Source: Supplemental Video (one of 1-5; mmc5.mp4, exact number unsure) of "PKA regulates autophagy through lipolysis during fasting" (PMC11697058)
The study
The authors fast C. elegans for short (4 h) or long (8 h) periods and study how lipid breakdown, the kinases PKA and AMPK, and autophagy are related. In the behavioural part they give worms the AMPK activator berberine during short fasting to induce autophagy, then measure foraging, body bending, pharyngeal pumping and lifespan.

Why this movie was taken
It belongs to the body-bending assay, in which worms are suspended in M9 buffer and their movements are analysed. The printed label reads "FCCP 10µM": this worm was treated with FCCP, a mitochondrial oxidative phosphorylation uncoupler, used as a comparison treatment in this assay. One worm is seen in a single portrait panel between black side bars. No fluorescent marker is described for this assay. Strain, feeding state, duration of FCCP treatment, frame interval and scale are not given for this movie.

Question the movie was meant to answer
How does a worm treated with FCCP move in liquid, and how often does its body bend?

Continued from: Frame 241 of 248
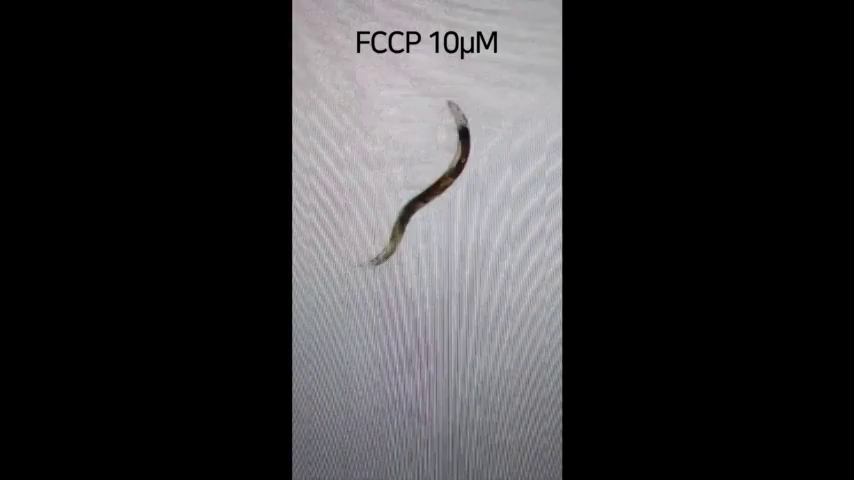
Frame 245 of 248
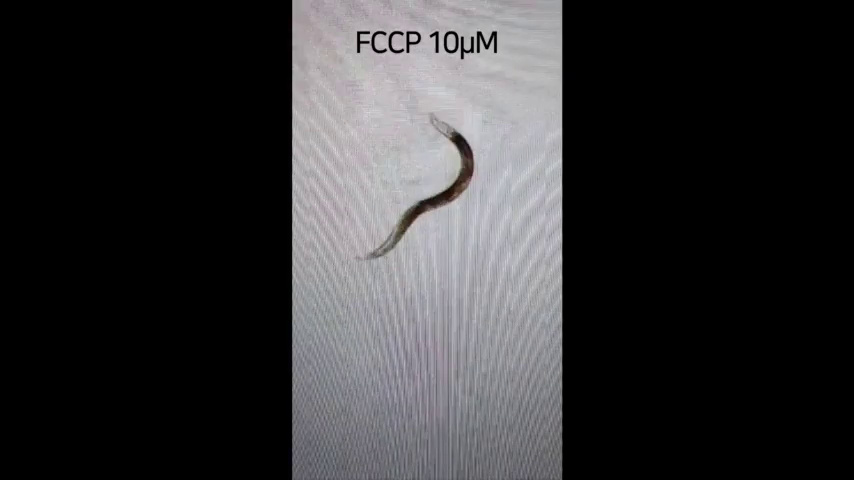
The worm carries through the favoured-side stroke it had just begun, turning the fold in the anterior trunk into a deep C, while the opposing bend still survives behind the midbody. Favoured-side muscle keeps shortening, so the head swings inward and the curve spreads back to take in the pale intestinal patch. Much of this deepening comes in a single frame step, so the fold is fast.

Unlike in most earlier strokes, the front and rear bends do not merge. The opposing curve stays distinct and the favoured-side bend at the tail flattens only slightly. This supports my suggestion that the opposing wave can reach posterior muscle, probably through B-type motor neurons, although the curve neither deepens nor clearly moves backward here, so drag from the folding front could also maintain it.

Near the end of the movie, FCCP-treated muscle still bends the trunk deeply, with no visible sign of progressive exhaustion. Without an untreated worm or a known frame interval within this movie, a milder effect cannot be excluded.

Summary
The worm swims by alternating dorsal and ventral body-wall muscle contraction, powered by ATP, whose mitochondrial supply FCCP is known to undercut. Times are frame numbers, because the frame interval is unknown. After a nearly still start, the worm made two deep bends toward one side (by 33), then alternated sides, with bends travelling from head to tail and one neck cycle every 16–20 frames (33–89). The trunk then stayed nearly straight for about ten frames, folded into a C (from about 100), and held it almost unchanged for about 15 frames (113–127) before a quick release. This one cycle took about 52 frames. From about 140 the earlier pace returned, with six successive C-bends toward the side of the held C, roughly 16–22 frames apart. Between them the neck bent clearly to the other side, but that bend faded as it moved back. In the last stroke an opposing bend persisted behind the midbody (234–245). Head motor neurons probably switched first, with B-type motor neurons relaying bends backward. Deep bends persisted to the end, without visible exhaustion.

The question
This FCCP-treated worm stays active and coordinated, but it interrupts its rhythm once and later bends mainly toward one side. Frames 108 and 245 show deep trunk bends; 178 and 213 show S-postures during incomplete reversals. The neck completed ten full cycles between frames 17 and 234: nine took 16–21 frames and one about 52. An untreated worm filmed for the same assay cycles every 11–12 frames without a break, and its bends stay about equally deep on both sides through the front two-thirds of the body. If both movies play at the same speed, this worm bends at roughly 60% of the untreated rate outside its pause, and its waves reach the rear poorly. No frame interval is given to turn this into bends per second, and one worm of each kind cannot show that FCCP is the cause.

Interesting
First, the trunk favours one side from about frame 100 onward although the neck keeps alternating with similar depth and duration on both sides. The bias therefore arises behind the neck, through steering, unequal dorsal–ventral drive or weak relay. I am confident of the bias and its place, but not of its cause or any link to FCCP. Tracking curvature in many treated and vehicle-control worms, with calcium imaging of dorsal and ventral muscle, would test it.

Second, opposing waves usually fade behind the anterior trunk, but one persists at 234–245. It may have had longer to travel before the next fold; passive drag is an alternative. Confidence is moderate. Curvature maps at known frame rate, plus brief optogenetic inhibition of B-type motor neurons, could separate these.

Third, the long pause combines a straight trunk with a held C, and both end in fast movements. In untreated worms too, the head straightens faster than it bends (PMC8560089), so the quick release is not unusual; the long wait is. Delayed circuit switching seems likelier than slow calcium removal, though confidence is low. Imaging muscle calcium and an ATP sensor during holds, across FCCP doses and exposure times, would distinguish them.

